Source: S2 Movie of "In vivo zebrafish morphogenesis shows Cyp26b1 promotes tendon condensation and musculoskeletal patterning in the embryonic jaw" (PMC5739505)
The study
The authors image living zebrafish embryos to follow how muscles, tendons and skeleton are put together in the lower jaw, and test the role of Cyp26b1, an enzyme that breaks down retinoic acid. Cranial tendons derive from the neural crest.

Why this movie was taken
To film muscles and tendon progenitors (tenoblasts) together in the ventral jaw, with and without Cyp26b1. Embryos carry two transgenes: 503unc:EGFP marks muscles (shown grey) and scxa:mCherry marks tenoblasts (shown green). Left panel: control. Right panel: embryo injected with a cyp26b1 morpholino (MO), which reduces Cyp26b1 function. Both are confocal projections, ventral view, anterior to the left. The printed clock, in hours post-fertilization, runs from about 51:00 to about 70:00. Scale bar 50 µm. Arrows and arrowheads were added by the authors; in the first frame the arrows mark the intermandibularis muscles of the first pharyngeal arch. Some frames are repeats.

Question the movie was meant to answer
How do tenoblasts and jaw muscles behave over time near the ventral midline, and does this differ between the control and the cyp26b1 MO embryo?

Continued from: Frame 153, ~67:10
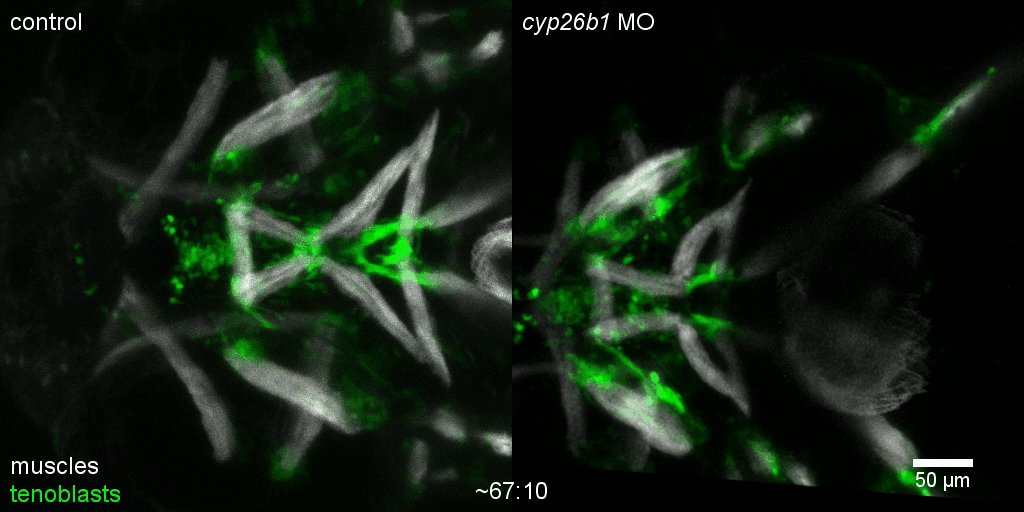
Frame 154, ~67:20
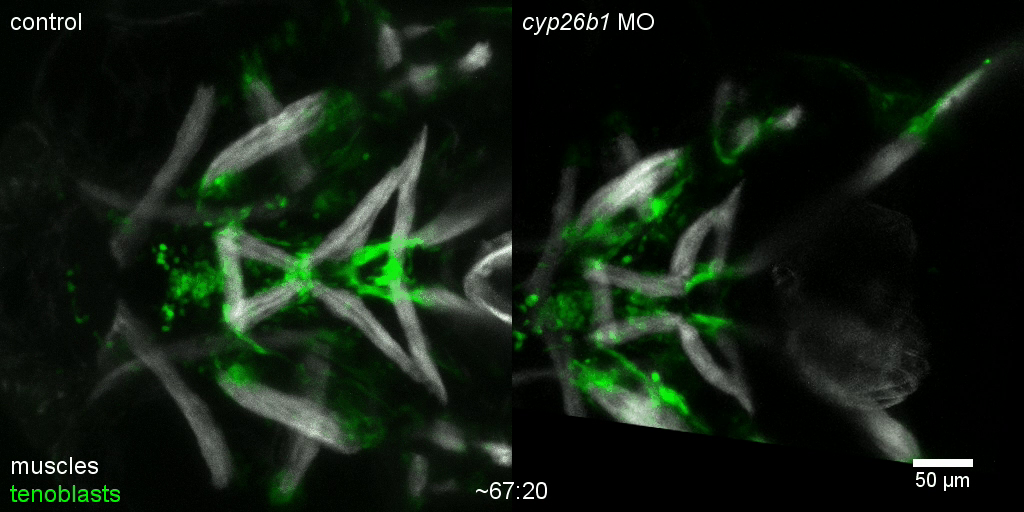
The jaw attachments do not visibly remodel in these 10 minutes. The control's whole jaw slides about 20 µm, mostly sideways, and every muscle-tendon contact travels with it. The compact scxa:mCherry hub stays joined to the tips of the first- and second-arch muscles, and the rear arms still overlap the fronts of the probable sternohyoideus muscles. Faint lengthwise lines within the intermandibularis posterior and interhyoideus suggest that each is a small bundle of parallel fibres, so the hub probably anchors several fibre ends from each muscle.

The morphant's intermandibularis posterior and interhyoideus still meet at two junctions about 30 µm apart, with scattered tenoblasts between. The lateral first-arch muscle on one side is now cut off by the slanted edge of the realigned image, so it has not been lost. That realignment can also hide drift, making spacing between structures more reliable evidence than position. By that measure, the morphant still shows no convergence.

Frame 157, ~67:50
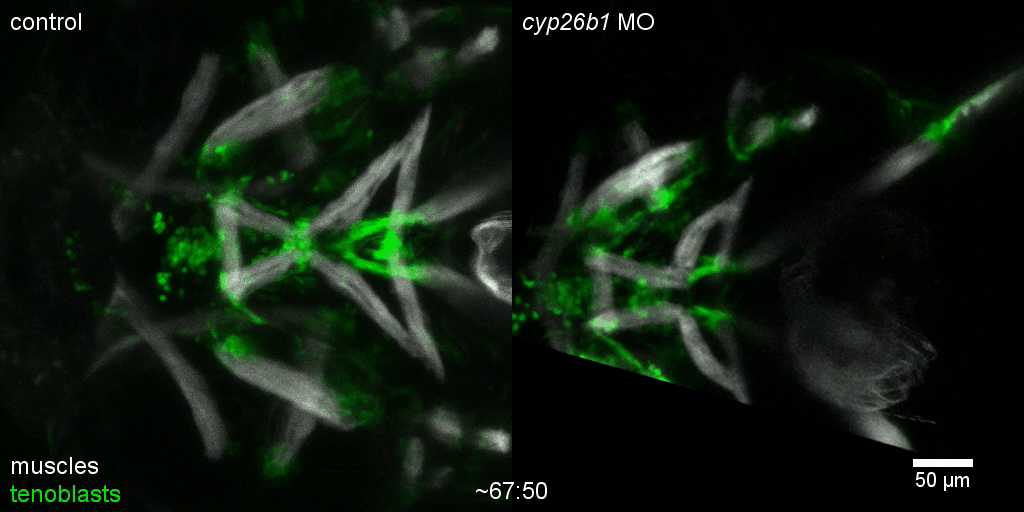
The jaw attachments hold their layout over these 30 minutes, and heart contraction is the clearest active process in the frames. The control's heart wall is smooth, then doubled, then indented. These are probably different phases of beating caught within each scan, as are the comb-like edges of the morphant's heart, and not growth or remodelling.

In the control, the jaw slides sideways by roughly 25 µm and tilts slightly, but the compact scxa:mCherry hub still joins the first- and second-arch muscles, the wedge behind it stays dense, and the rear arms keep their shape. In the morphant, the posterior intermandibularis and interhyoideus ends still meet on each side, about 30 µm apart, with tenoblasts scattered between them. Contacts that travel intact through these shifts fit established attachments, though mechanical strength is not tested here.

The morphant's cropped lateral muscle is more fully visible at 67:40, before the image edge cuts it off again, confirming that it was not lost. The round scxa:mCherry body nearby also persists, making a quick division or clearance less likely.

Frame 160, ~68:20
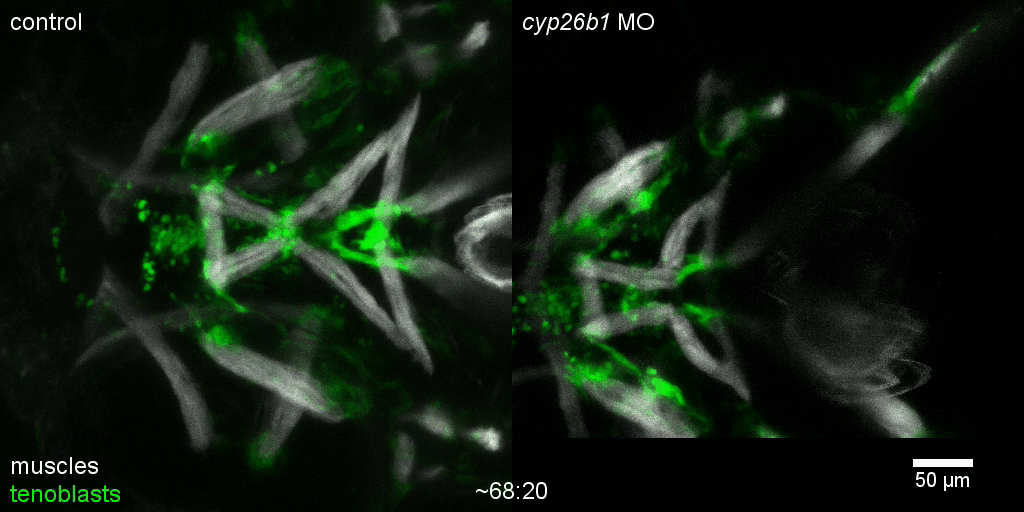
The midline attachments keep their layout over these 30 minutes, while realignment of the morphant image brings a cropped lateral first-arch muscle back into view. With both sides visible, scxa:mCherry cells lie at this muscle's front end and clump along its inner border on each side. In the control they mostly cap the muscle ends. Because both sides show the pattern, tilt alone is a less likely cause, so reduced Cyp26b1 may disturb tenoblast placement laterally as well as at the midline, although imaging depth could contribute.

The thin strand from the intermandibularis runs back to one of these clumps. The round body beside it may therefore belong to this larger tenoblast group and not be a lone dying or dividing cell.

The morphant's two junctions remain about 30 µm apart, with no tenoblasts condensing behind them. The control's jaw and heart shift forward together by roughly 12 µm, mostly drift, but the interhyoideus also lengthens by about 5 µm, so the jaw is still growing forward. Its hub and the dense wedge behind it stay intact. Both hearts change outline between scans, consistent with beating.

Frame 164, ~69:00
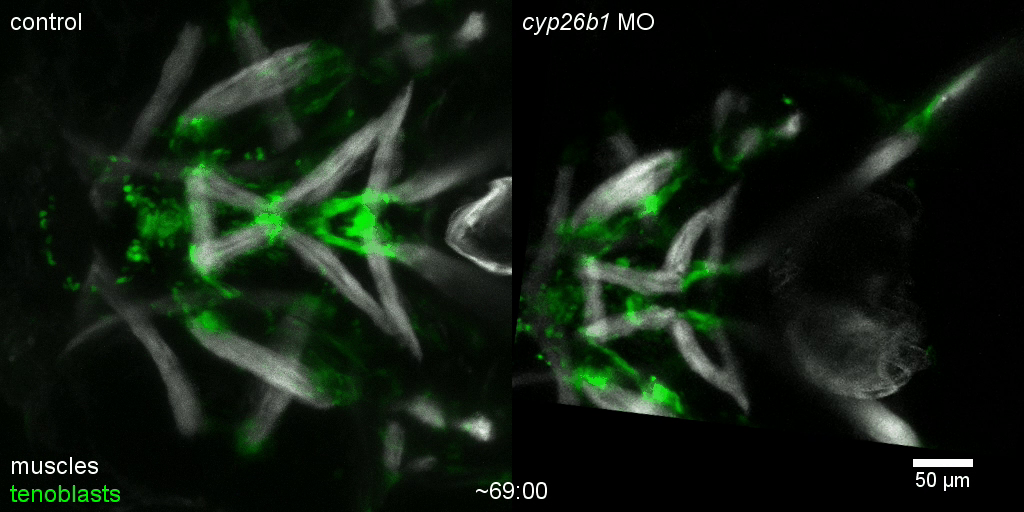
The jaw's muscle-tendon layout again holds over these 40 minutes, so whatever maturation is under way, such as matrix deposition by tenoblasts, is not something these two reporters reveal. In the control, the jaw slips about 15 µm forward and sideways, mostly in the last 10 minutes. The compact scxa:mCherry hub and the tips of the first- and second-arch muscles move together, and the rear arms keep their shape. The control heart's front wall alternates between rounded, angular and doubled outlines, as expected from beating.

In the morphant, intermandibularis posterior and interhyoideus still meet on each side, about 30 µm apart. A short patch of tenoblasts persists between the intermandibularis strands, without growing into a bridge or gathering at the junctions. The round body also stays against the lateral tenoblast clump, supporting its being part of that group. Roughly nine hours after the control's hub was established, the morphant's contacts look stable but separate, making a short delay unlikely; slower convergence beyond this movie remains possible.

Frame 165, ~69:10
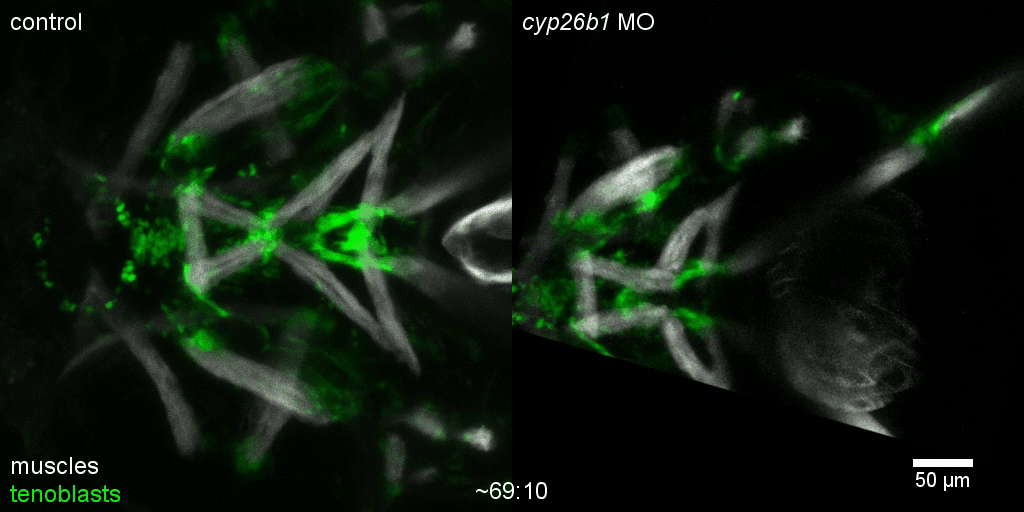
The jaw attachments do not remodel in these 10 minutes. The control's jaw slips sideways by about 13 µm, and its heart moves similarly, so the embryo has drifted. The compact scxa:mCherry hub stays joined to the tips of the first- and second-arch muscles, and the rear arms still overlap the probable sternohyoideus muscles. The control heart's wall goes from doubled to a smooth, pointed outline, as expected from scanning a beating heart.

In the morphant, intermandibularis posterior and interhyoideus still meet at two junctions about 30 µm apart. The tenoblast patch between the strands looks slightly rounder, a change too small to count as condensation. The probable sternohyoideus, with tenoblasts still between its stretches, shifts slightly relative to the realigned jaw, so the head may have turned a little against the trunk. That realignment also crops one lateral muscle and its tenoblast clumps, so their disappearance is not cell loss.

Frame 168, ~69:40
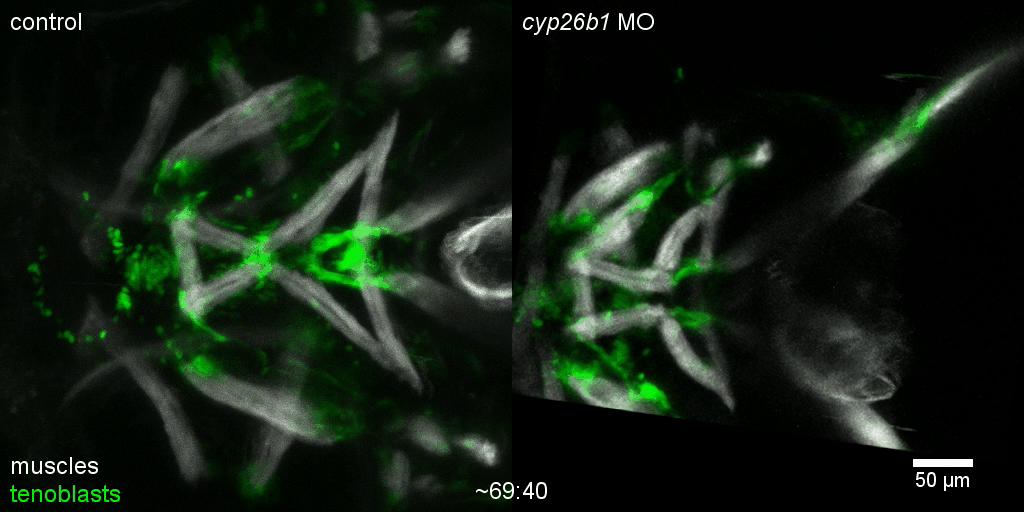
The midline attachments hold through these 30 minutes, but the morphant probably moves during the last scan. At 69:40 a bright 503unc:EGFP patch edged by tenoblasts appears within 10 minutes between one lateral first-arch muscle and the intermandibularis. That is too fast for a new muscle to differentiate. The small muscles behind it shift forward and inward at the same time, and extra scxa:mCherry signal appears on the opposite side, so a twitch or slip has probably recorded displaced tissue twice. A deeper muscle coming into view is the alternative.

The morphant's intermandibularis posterior and interhyoideus still meet at two junctions about 30 µm apart. The tenoblast patch between the strands dims and looks less compact, so its slight rounding was not the start of condensation. The cropped muscle and its clumps return at 69:20, confirming that no cells were lost.

In the control, the jaw drifts sideways by about 18 µm with its hub, rear wedge and rear arms intact, while the heart's changing outlines fit beating.

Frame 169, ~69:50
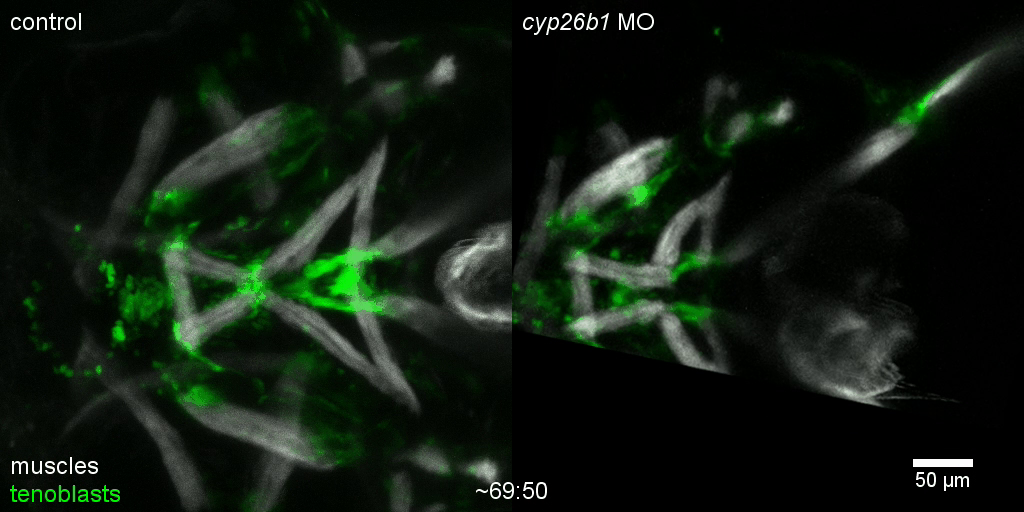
The bright muscle patch seen in the morphant at 69:40 has gone within 10 minutes, and the small muscles behind it are back in place. No muscle differentiates and disappears that fast, so a twitch or slip during the scan, already the likeliest reading, is now better supported than a deeper muscle coming into view. The lateral first-arch muscle and tenoblast clumps on the other side are only cropped by the realigned image edge.

The attachments themselves do not change. The morphant's intermandibularis posterior and interhyoideus still meet separately on each side, about 30 µm apart, with scattered scxa:mCherry cells between. In its probable sternohyoideus, tenoblasts again lie between two muscle stretches.

The control jaw slides sideways by roughly 20 µm with its hub and rear wedge intact. Faint tenoblast signal between hub and rear arms looks fuller, probably from a slight depth change. Near the end of filming, the pair of embryos suggests that reduced Cyp26b1 spares muscle formation and muscle-tenoblast contact but disturbs tenoblast gathering at two midline sites, the hub and the wedge.

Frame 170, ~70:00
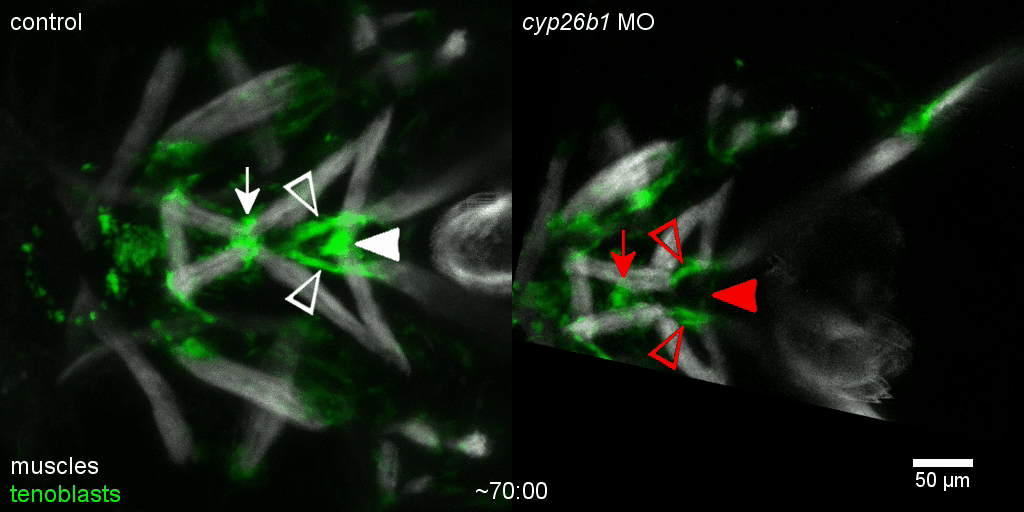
The attachments do not remodel in these last 10 minutes, and the authors' marks pick out the two midline sites at which the embryos differ. In the control, scxa:mCherry cells form the compact hub (arrow), two rear arms (open arrowheads) and the median wedge between those arms (filled arrowhead), where the probable hyohyoideus muscles reach the midline. These match sites of scxa expression mapped at 72 h: the mandibulohyoid junction, the sternohyoideus tendons and the hyohyoideus junction [PMC6662971].

In the morphant, tenoblasts lie scattered between the intermandibularis strands and both rear arms persist, but the corresponding median space holds only a very faint thread of signal. The intermandibularis-interhyoideus junctions remain about 30 µm apart. Paired attachment sites thus form while two midline sites fail to assemble normally, probably through disturbed tenoblast condensation, positioning or maintenance under excess retinoic acid; altered skeletal spacing could contribute.

The control jaw and heart slip sideways together by roughly 35 µm, which is drift. With one embryo per condition and no retinoic acid readout, the mechanism remains inferred.

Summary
The jaw joins mesoderm-derived muscles to neural crest-derived tenoblasts, which prefigure tendons. At ~51:00 scxa:mCherry tenoblasts occupy the midline while the intermandibularis muscles are barely detectable. From ~53 to 60 h, first- and second-arch muscles differentiate and lengthen. In the control their tips meet where tenoblasts gather into a compact hub, and two rear arms align toward the probable sternohyoideus.

A second midline site then assembles in the control. A thread of tenoblasts spans the rear arms from ~61:20, gains cells or scxa signal steadily, contacts a hyohyoideus tip by ~64:30, is a dense wedge by ~65:50 and levels off by ~67:00. Meanwhile the jaw advances relative to the heart and the lateral second-arch ends, and the interhyoideus lengthens by roughly a third between 61:50 and 69:50.

In the morphant, muscles form and contact tenoblasts, but intermandibularis posterior and interhyoideus meet separately on each side. Their two junctions draw closer until ~62:50 and then stay about 30 µm apart through 70:00; the interhyoideus hardly lengthens. Most of the morphant's later shifts are drift, realignment or heartbeat.

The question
Partly answered. In the control, tenoblasts condense sequentially at two midline sites as muscles converge (hub by ~60:10; rear wedge from ~61:20 to ~67:00). In the morphant, tenoblasts stay scattered between the intermandibularis strands and the rear site never brightens beyond a very faint thread. The paired rear arms, already present at 51:00, persist but stay shorter. The behavioural difference between these two embryos is clear. Its cause is not: each condition has one embryo, there is no rescue or retinoic acid readout, and cartilage is unlabelled. In the study's companion movie, a cyp26b1 mutant's first- and second-arch muscles do meet at the midline, so failure to converge is not inevitable when Cyp26b1 is lost. The movie cannot separate failed migration, condensation or survival from skeletal spacing.

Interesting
1. The control's rear wedge starts more than an hour after the hub is compact, and its thread precedes contact with the hyohyoideus. Tenoblasts may be recruited from the arms, or resident cells may raise scxa expression. The timing is fairly certain, the source unknown. Photoconvert tenoblasts at ~60 h and track them, with and without muscle.

2. The control's interhyoideus lengthens steadily while the morphant's stays short and bowed outward. Cartilage growth stretches facial muscles in other zebrafish work [PMC10224984], so the morphant's skeleton may grow less, or its muscles may lack a shared midline anchor. The length difference is clear; the tension reading is a guess. Sever the control hub by laser and measure recoil and bowing, with cartilage labelled in both embryos.

3. Morphant tenoblasts line the inner border of the lateral first-arch muscles on both sides, while the control's mostly cap muscle ends (66:40, 68:20). Cyp26b1 may help restrict tenoblasts to attachment sites there too. Confidence is moderate, because depth and tilt differ. Compare three-dimensional stacks from many embryos, including cyp26b1 mutants and retinoic acid-treated embryos, with cartilage labelled.

